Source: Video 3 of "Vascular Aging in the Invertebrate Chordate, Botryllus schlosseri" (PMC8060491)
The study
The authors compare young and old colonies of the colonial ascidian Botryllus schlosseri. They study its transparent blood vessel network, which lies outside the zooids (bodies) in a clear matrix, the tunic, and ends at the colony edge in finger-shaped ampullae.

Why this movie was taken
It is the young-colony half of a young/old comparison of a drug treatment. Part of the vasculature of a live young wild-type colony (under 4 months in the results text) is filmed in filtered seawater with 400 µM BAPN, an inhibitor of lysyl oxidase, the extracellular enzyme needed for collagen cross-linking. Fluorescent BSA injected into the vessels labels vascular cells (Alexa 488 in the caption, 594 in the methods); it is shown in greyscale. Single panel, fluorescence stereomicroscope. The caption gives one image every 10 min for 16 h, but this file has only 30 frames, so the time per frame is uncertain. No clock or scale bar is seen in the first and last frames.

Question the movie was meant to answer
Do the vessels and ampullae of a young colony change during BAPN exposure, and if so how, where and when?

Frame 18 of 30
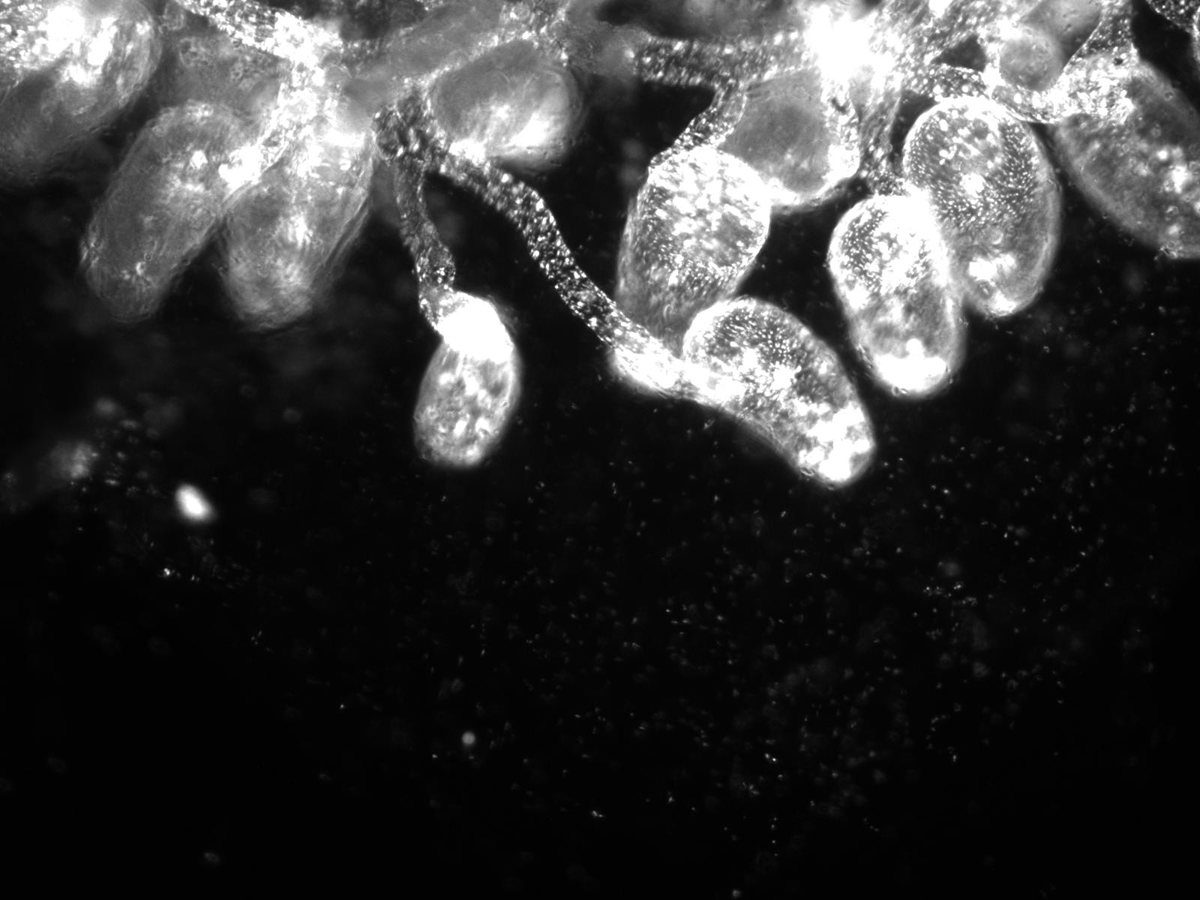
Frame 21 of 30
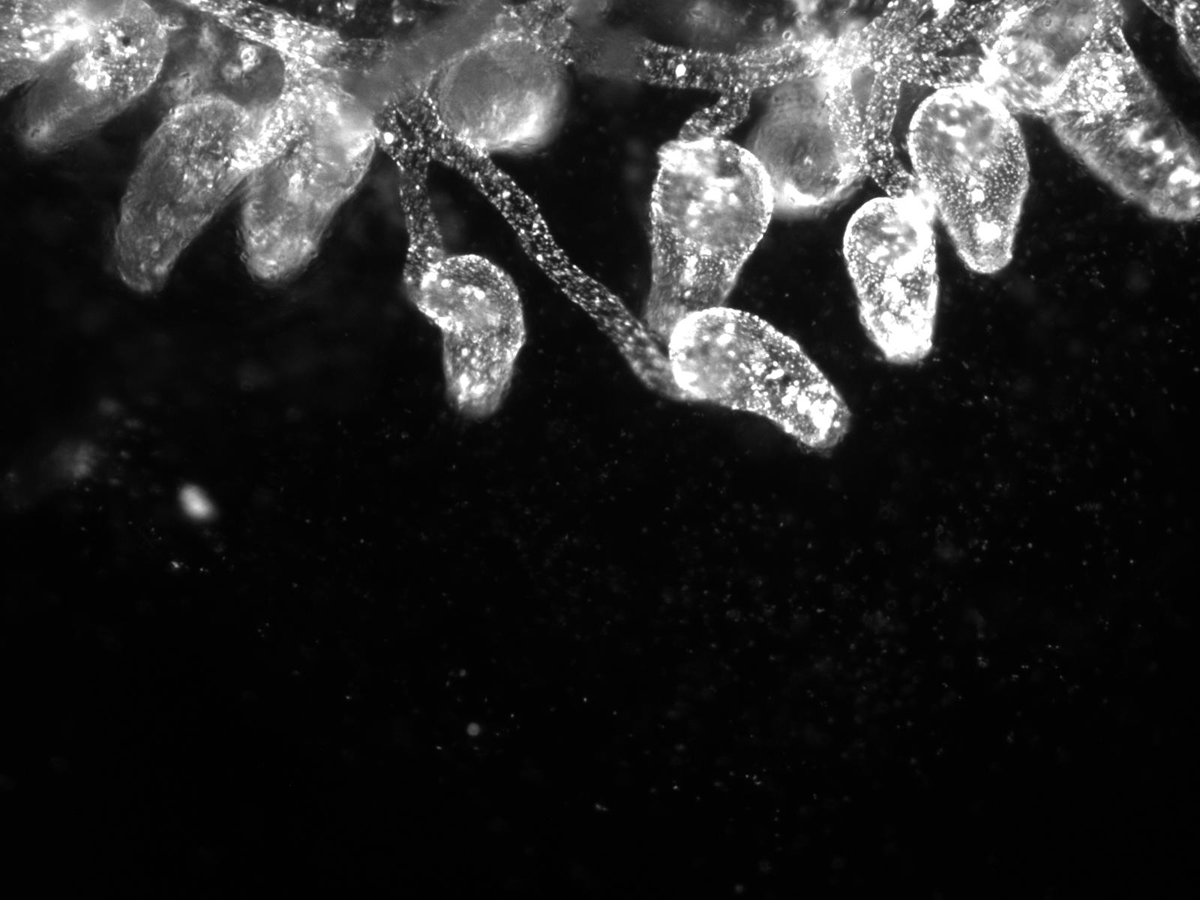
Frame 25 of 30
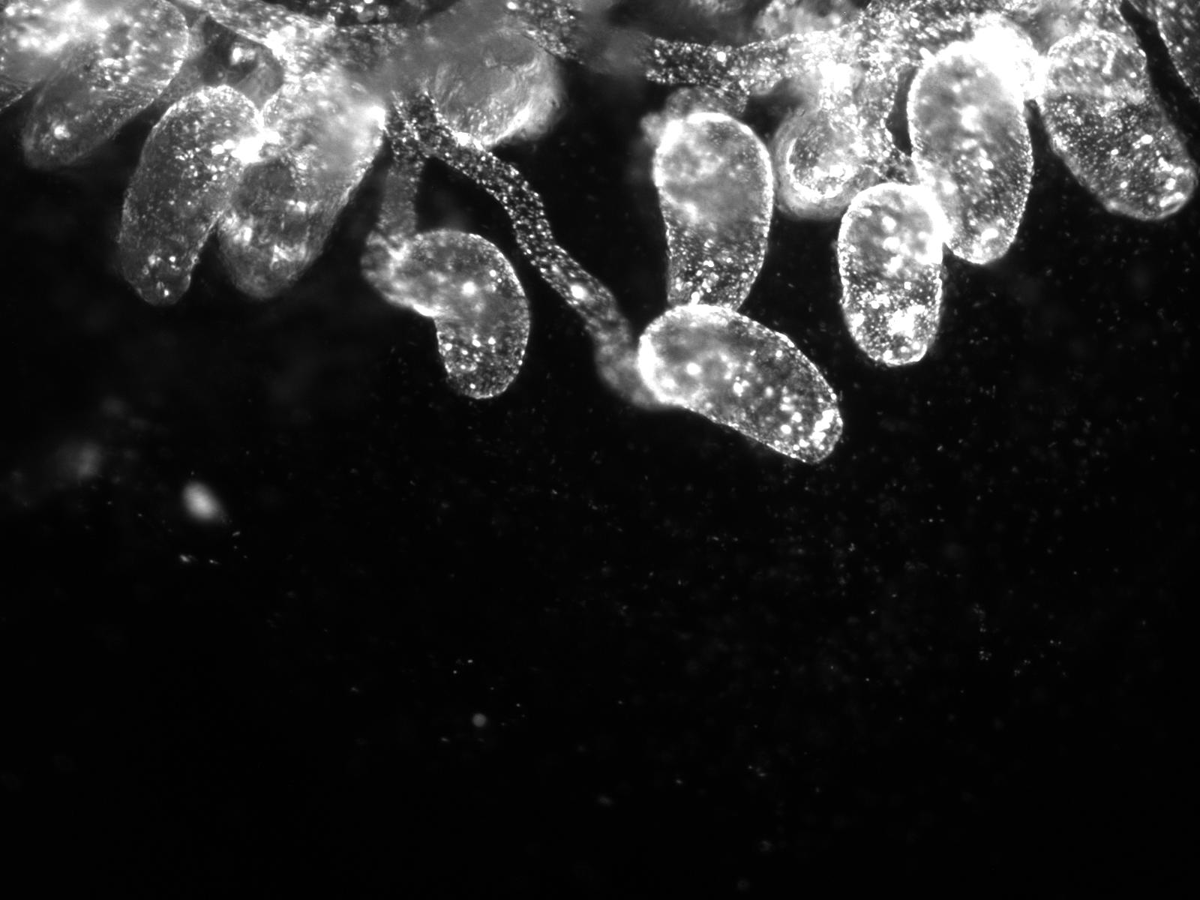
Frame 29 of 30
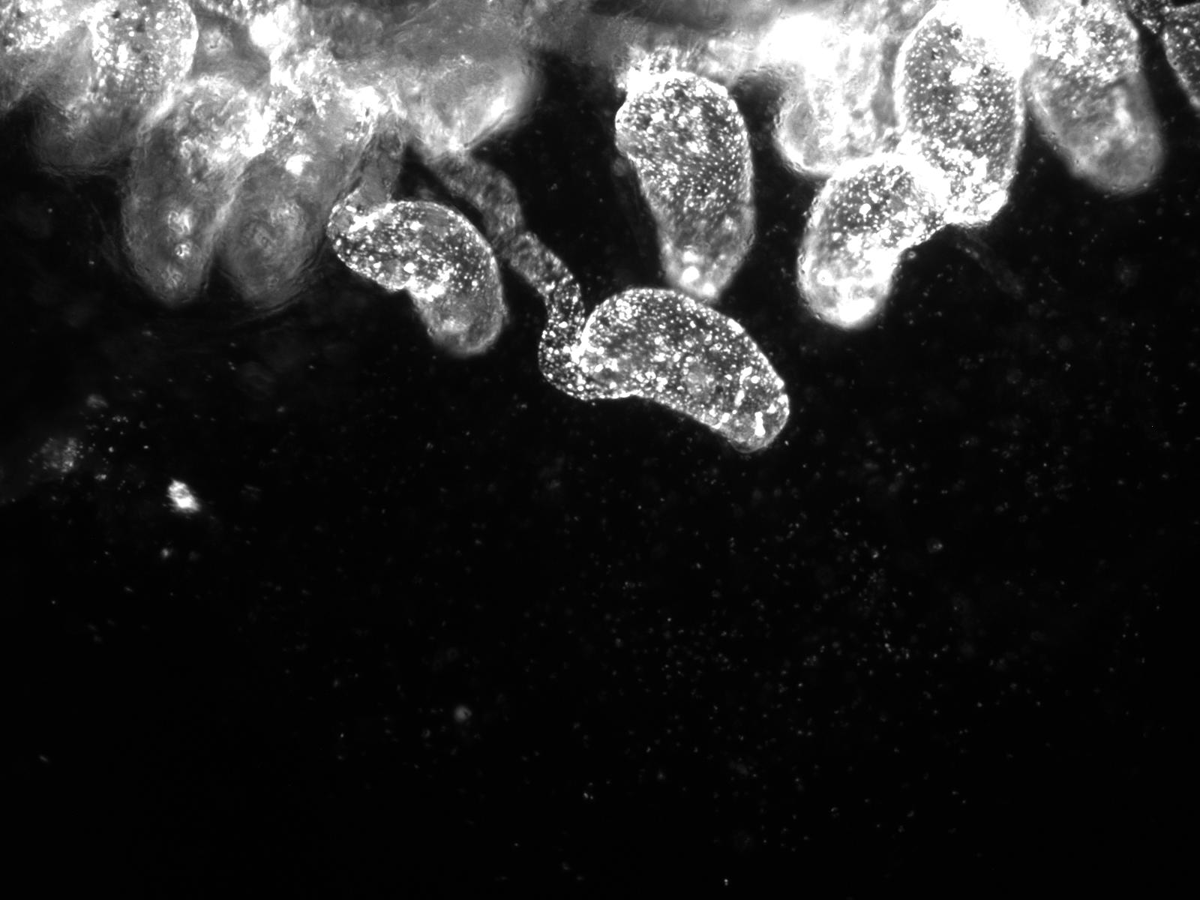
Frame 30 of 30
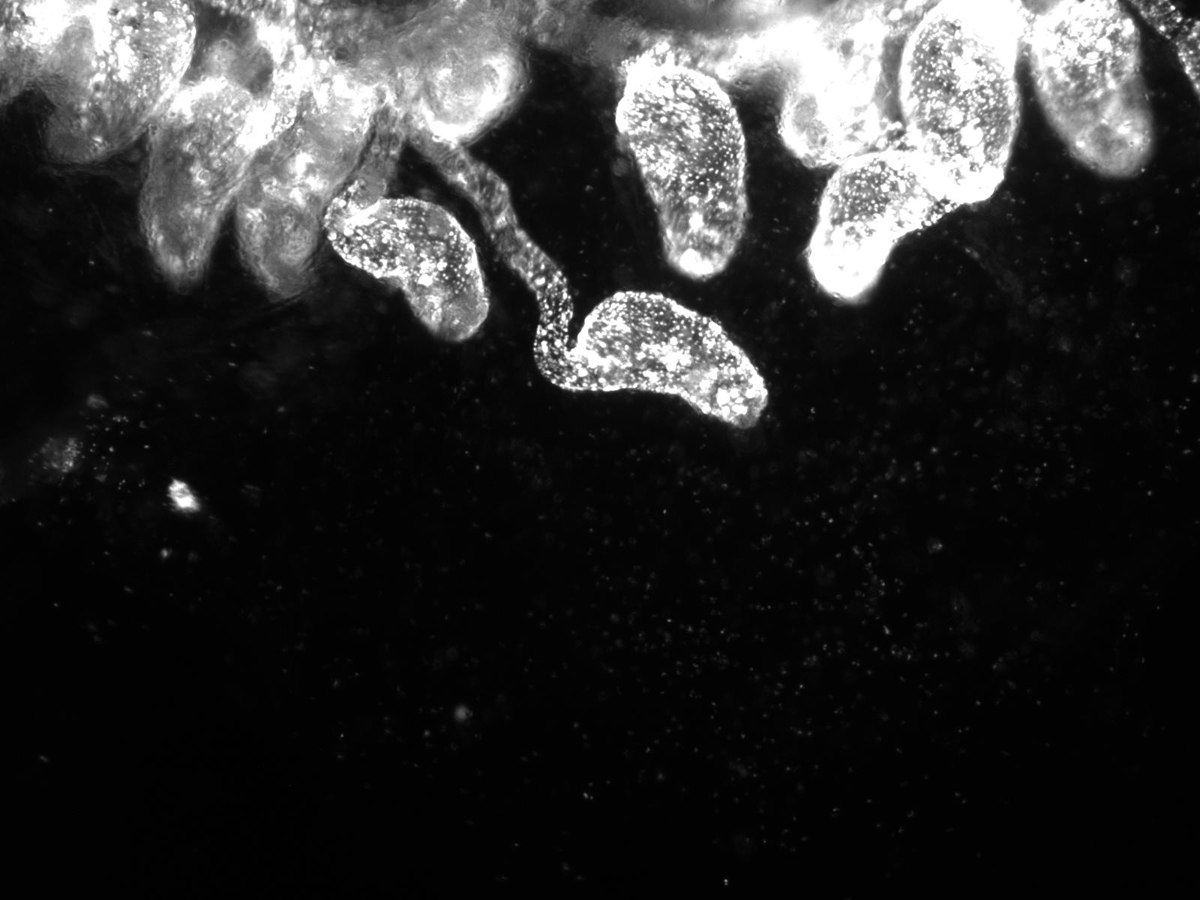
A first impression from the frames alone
A retracting vessel shortens, then becomes slack and folds into a hook instead of thinning or breaking. Seen: the longest stalk is fairly straight around frames 20-22, kinks at its outer end by frame 25 and is a clear hook by frames 28-30, with a continuous punctate wall. The hook persists when the ampulla deflates at frame 30. Inference: a vessel pulling its own ampulla inward should stay straight, so the distance between its ends is probably being reduced by something else, such as tunic contraction or withdrawal of neighbouring vessels. Alternatives are one-sided contraction of the stalk wall, or a bend that was always present in depth and turned into view.

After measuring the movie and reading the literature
A retracting sea-squirt vessel shortens, then hooks over
In one drug-treated young sea-squirt colony, the longest vessel stalk shortens while nearly straight and then its outer end folds into a hook where it meets its swollen tip; whether the stalk is really slack, and what causes the fold, was not tested.

What could not be tested comes first: there is no z-stack, cut or force measurement, and no untreated young time-lapse. Whether the stalk is slack, and whether BAPN causes the fold, is open.

When a young Botryllus colony is soaked in BAPN its vascular bed withdraws toward the bodies. In this colony the longest stalk shortens from about 508 to 378 px between frames 3 and 20 while contour/chord stays near 1.03. From frame 20 to 30 end-to-end distance falls 15% but contour about 8%, and the ratio rises from 1.015±0.010 to 1.102±0.033. The outer end turns from about -21 to -98 degrees, without thinning. So the hook is real.

Several results weaken the stronger reading. Leaving out the last 40 px, which may belong to the ampulla, nearly halves the excess (1.011 to 1.062). Frame 20 is a favourable baseline, since frames 15 and 18 were already about 1.03. The bend did not start at frame 25: a 17-30 degree turn exists in frames 11-18, and the stalk-ampulla angle swings steadily. The crisp hook at frame 28 coincides with refocusing and a field jump. Most important, the short left stalk halves in length while staying almost straight, although its neck folds. Slack is therefore seen in 1 of 2 measurable stalks; neck folding in 3 of 6 front-row ampullae, the other three unfolded or hidden. A hinge-like neck about which the ampulla pivots explains nearly as much as slack does.

The first reader's driver, tunic contraction, is unlikely in frames 28-30: far and right-margin particles do not move, nor do those between the stalks for frames 28-29, while hook and ampullae shift about 5-13 px per frame. Before frame 28, far particles drift opposite to the neck, but near particles could not be tracked, so local matrix deformation is untested. One-sided wall contraction and a bend hidden in depth also remain.

The old colony under BAPN hardly retracts, and Video 1 shows no ampulla stalk, so neither tests repeatability. The source paper prints the hook in Figure 6B but describes only loss of bed size. Vessel bending after loss of axial tension is known in arteries. The earlier BAPN papers could not be read. What is new is a measured time course in one stalk of one colony, a modest case of a known behaviour.

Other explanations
Probabilities overlap.
1. Ampulla pivoting on its neck without stalk slack (40%). For: axis swings 64 to 21 deg from f11 on; movement largely sideways; left stalk straight but folded at its neck. Against: the long shaft also gains waviness.
2. Existing bend out of plane and turned into view (25%). For: early turn, defocused distal stalk, refocus at f28. Against: angle changes in f20-27 before the refocus; three necks fold.
3. One-sided contraction of stalk or neck wall (20%). For: Botryllus vascular epithelium contracts (PMC9720745). Wall lengths were not separated.
4. Bulk tunic contraction (10%). Against: static particles in f28-30; earlier local deformation untested.
5. Drift, splice or focus artefact alone (5%). Translation cannot change contour/chord or angles.
6. Folding unrelated to BAPN: cannot be excluded, no untreated control.

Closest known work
Nearest opened: PMC8060491 (source): same movie, hook printed in Fig. 6B but not described. Left as new: only the time course and measurements.
PMC8414815 (opened by keyword): arteries buckle or kink; theory gives lower critical pressure with less axial tension; it cites reduced axial tension and elastin degradation as causes. Same: lateral bending of a pressurised tube. Differs: vertebrate arteries, no regression; tension here is unmeasured.
PMC9720745 (opened by keyword): rhythmic ampulla contractions, about 0.011 Hz, which move the tunic at takeover. No folding in passages read.
PMC4173039 (opened by keyword): contractile ampullae and regeneration; no folding found.
PMC10649753 (abstract only): active tunic contraction in Halocynthia.
Rodriguez 2017 and Madhu 2020, the original BAPN papers, were not found; a guessed id was not in the open collection. They may already show folding.

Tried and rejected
- Automatic snapping cut the hook's corner, unstable in f25-28; replaced by dense hand points.
- First width script crashed, rewritten.
- Patch correlation of tunic texture failed near ampullae (r about 0.1); particle voting worked far away, and near vessels only from f28.
- Sudden buckling at f28: rejected, refocus and field jump.
- Slack as a general feature: rejected, the left stalk stays nearly straight.
- A bent neck in the old colony is bent from frame 1 and stays so: bent necks can be static.
- Video 1 as an untreated control: no stalk seen.

